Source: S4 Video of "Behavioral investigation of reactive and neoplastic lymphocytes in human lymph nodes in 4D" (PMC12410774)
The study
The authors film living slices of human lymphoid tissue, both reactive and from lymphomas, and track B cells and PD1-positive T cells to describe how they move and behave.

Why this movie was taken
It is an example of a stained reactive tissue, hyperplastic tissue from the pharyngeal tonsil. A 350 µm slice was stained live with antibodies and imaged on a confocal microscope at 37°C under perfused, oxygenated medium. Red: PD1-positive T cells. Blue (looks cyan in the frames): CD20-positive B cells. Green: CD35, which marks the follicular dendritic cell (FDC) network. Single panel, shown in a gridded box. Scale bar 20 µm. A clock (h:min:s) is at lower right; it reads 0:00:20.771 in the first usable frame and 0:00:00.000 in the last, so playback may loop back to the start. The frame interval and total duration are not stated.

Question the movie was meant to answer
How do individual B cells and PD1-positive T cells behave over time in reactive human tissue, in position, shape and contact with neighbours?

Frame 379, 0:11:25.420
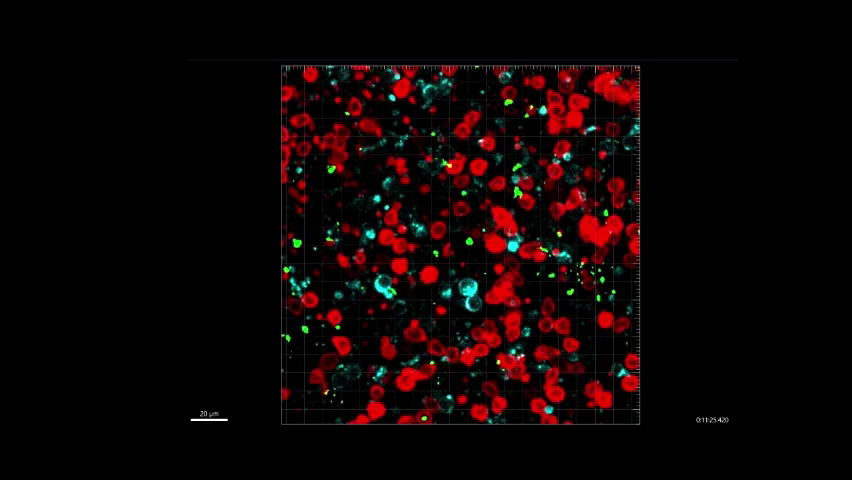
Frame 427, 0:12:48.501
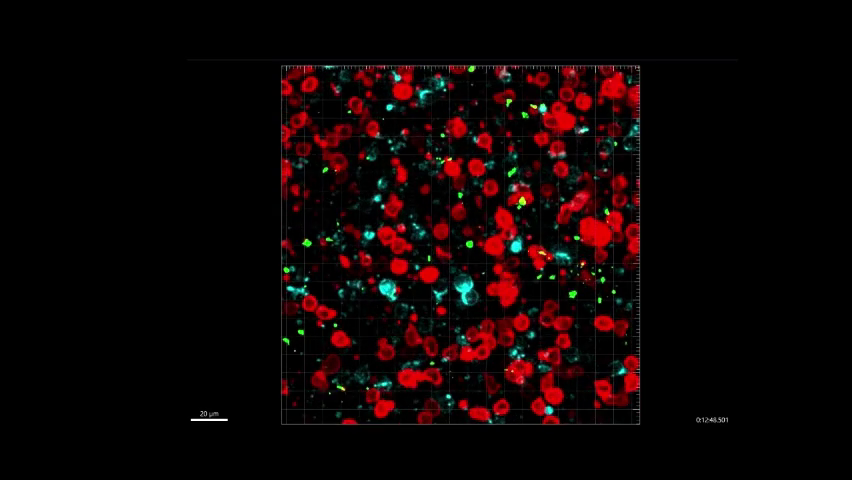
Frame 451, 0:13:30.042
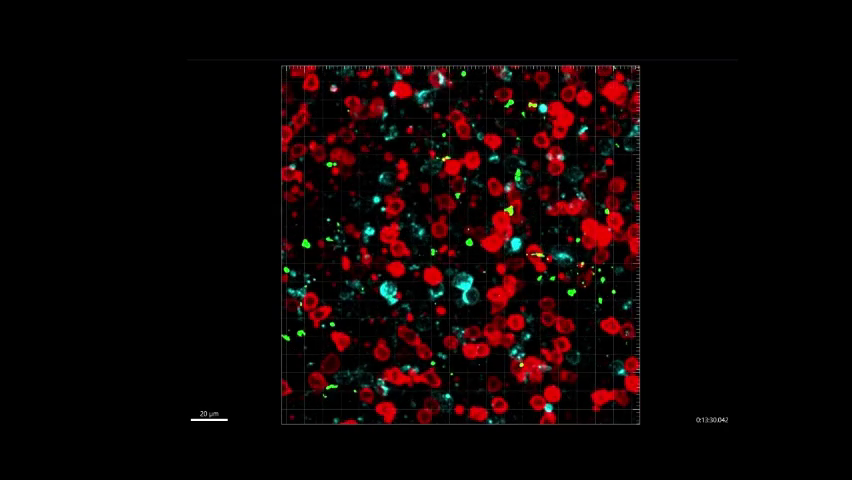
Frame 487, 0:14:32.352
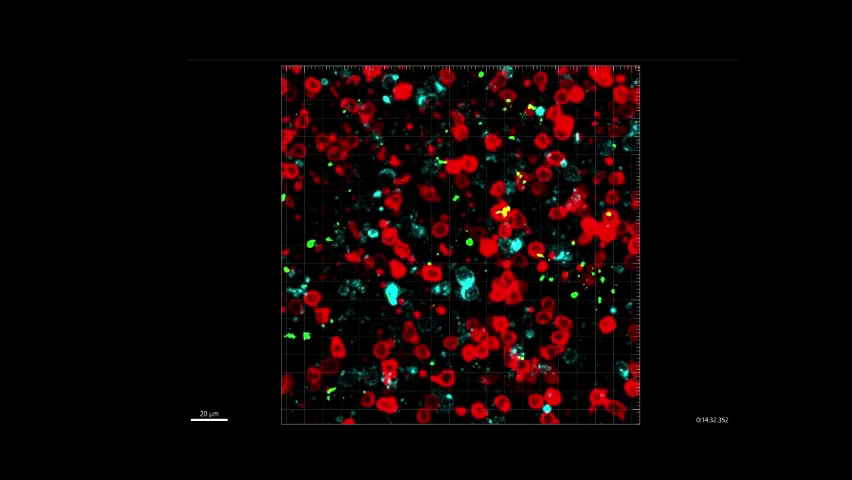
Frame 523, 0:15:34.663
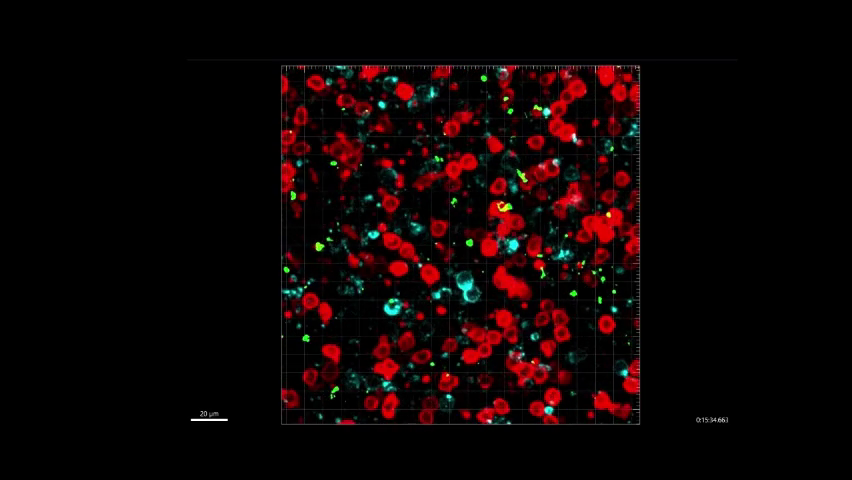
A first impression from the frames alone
A CD35 fragment appears to be relayed between PD1-positive T cells. The fragment begins to overlap a T cell around 11:46-12:48, meets another T cell around 13:30-13:50 and overlaps it while branching and curling until about 16:36, is free of overlap around 17 min, then overlaps a third T cell from 18:20 to 19:43. It deforms while on the cells and ends far from its start, while the central CD35 fragment was still nearly stationary for most of that time. Established view: FDC networks hold antigen in place and T cells scan B cells. T cells moving CD35-bearing material between sites is not explained by the background. Inference: sticky FDC debris, nibbling of FDC membrane by T cells, or material bound through antibody or complement.

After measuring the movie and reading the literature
Drifting CD35 scrap meets T cells; relay unsupported
In a live human adenoid slice, one small CD35-positive scrap drifted about 44 micrometres in 20 minutes and overlapped three T cells in turn, but it made almost no headway on the second and the third hardly moved, so only the first of the three could have carried it and the movie does not show a relay.

The test that would decide this, whether fragment and T cells lie at the same depth, cannot be run on a flat rendered movie, and there is only one fragment in one movie.

What is seen: a scrap of CD35 staining in a living human adenoid slice can be followed through 57 of 57 time points, and it coincides in turn with three PD1-positive T cells. It bends and branches. Five near-immobile CD35 particles show that the stage did not move.

The relay reading needs each T cell to move the scrap. Only one of three could have. On the second cell, which covers it most completely, the scrap gains 2.9 µm, and when that cell leaves the scrap stays. The third cell is nearly still while the scrap slides onto it. The first agrees with the scrap's motion in one axis only, and its own track is uncertain. A local motion measurement that recovers known cell motion (r about 0.7, n = 323) finds no relation for this scrap (p = 0.57, n = 19). Its speed is the same over T cells as off them.

Some measurements point the other way. Overlap in the late window exceeds that of nearby placements (75 against 25%), although an equally long overlap run arises in one of ten random placements. If dim neighbouring T cells are counted as contacts, 21 µm of the 43 µm downward progress falls in contact steps and 7 µm in free ones; under strict overlap the balance is reversed. So I do not claim that the scrap travels mainly in the open, and tugging by one or more T cells remains possible. Two other fragments move with overlapping red, uncorrected for multiple tests. Against a special role for T cells, 3 of 15 mobile CD35 tracks never meet the overlap criterion and move just as fast.

The likeliest account is a mobile CD35 scrap crossing T cells in a crowded projected volume, with some jostling. Its identity, its depth and the cause of its directed drift are untested.

The source paper uses CD35 as a landmark and reports nothing like this in its text, Figs 1-5, S1 Fig or S5. Similar human imaging in PMC9643435 already describes CD35 network motion linked to nearby lymphocytes and stretching under them, and mouse work in PMC7614509 describes drifting germinal-centre fragments. What is left is one long drift of one scrap, which raw z-stacks and a macrophage marker could explain.

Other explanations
Rivals overlap, so probabilities do not sum to 1.
1. True T-cell relay (carry and hand-over between at least two cells): about 4%. For: ordered overlaps. Against: 2 of 3 encounters show no carriage.
2. Real contact and tugging by A, and perhaps by the dim cells met earlier, without relay: about 30%. For: A agrees in x; loose-contact split of progress; fragments follow local red weakly (slope 0.24 overlapped). Against: slope is 0.17 without overlap too; for this fragment p = 0.57; A disagrees in y.
3. Projection only (different depths) for at least one encounter: about 45%. For: red values rise inside the green outline over B, so the display adds colours; same longest overlap run or longer in 9.9% of random placements. Against: no z-data either way.
4. Carriage by an unlabelled cell or macrophage process, or a CD35 patch on a motile B cell: about 35%. For: downward bias (sign-flip p = 0.0009), MSD exponent 1.22 against a median 0.71. Against: no visible carrier; the bias was tested in one chosen track.
5. Trogocytosis: about 3%. Against: no green leaves with B.
6. Stage drift or repeated frames as cause: excluded.

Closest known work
Nearest opened: PMC9643435 (passages read; similar human live-tissue imaging with CD35, CD20, PD1). It reports 'localized and pulsative' CD35 motion of about 0.27 µm/min by optical flow, correlation of FDC and neighbouring lymphocyte speed, and 'directed stretches of the flexible network morphology when lymphocytes moved directly on top of the network'. Same: CD35 material that moves and deforms with lymphocytes on it. Left as new: one apparently detached scrap moving about 44 µm at about 6 µm/min (different measure); no mechanism.
PMC7614509 (passages read): mouse germinal-centre dead-cell fragments migrate; the authors weigh bumping or carriage by B/T cells and argue against both from MSD. Differs: B-cell fragments, no CD35, subdiffusive (ours fits 1.22).
PMC3448061 (passages read): FDC iccosomes endocytosed by GC B cells. Differs: B cells, not T cells.
PMC8534096 (searched inside): no CD35 or FDC motion in the matches.
PMC2806835 (listing only, not opened): T and B cells take APC membrane by trogocytosis.

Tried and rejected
My first claim, that more than half of the travel was in the open, was narrowed: it fails under looser contact rules. Phase-correlation drift used a region including the static frame and was replaced by immobile particles. Pooled overlapped speeds look faster (3.5 against 1.8 µm/min) but are confounded by fragment identity; paired over 16 tracks, p = 0.16. The same-cell contact-bout search missed fragment 29, the natural positive, so its negatives are unused. Fragment 29 sits in a saturated cluster where no carrier can be followed. A's track may merge with a neighbour (distance jumps 2-7 µm).

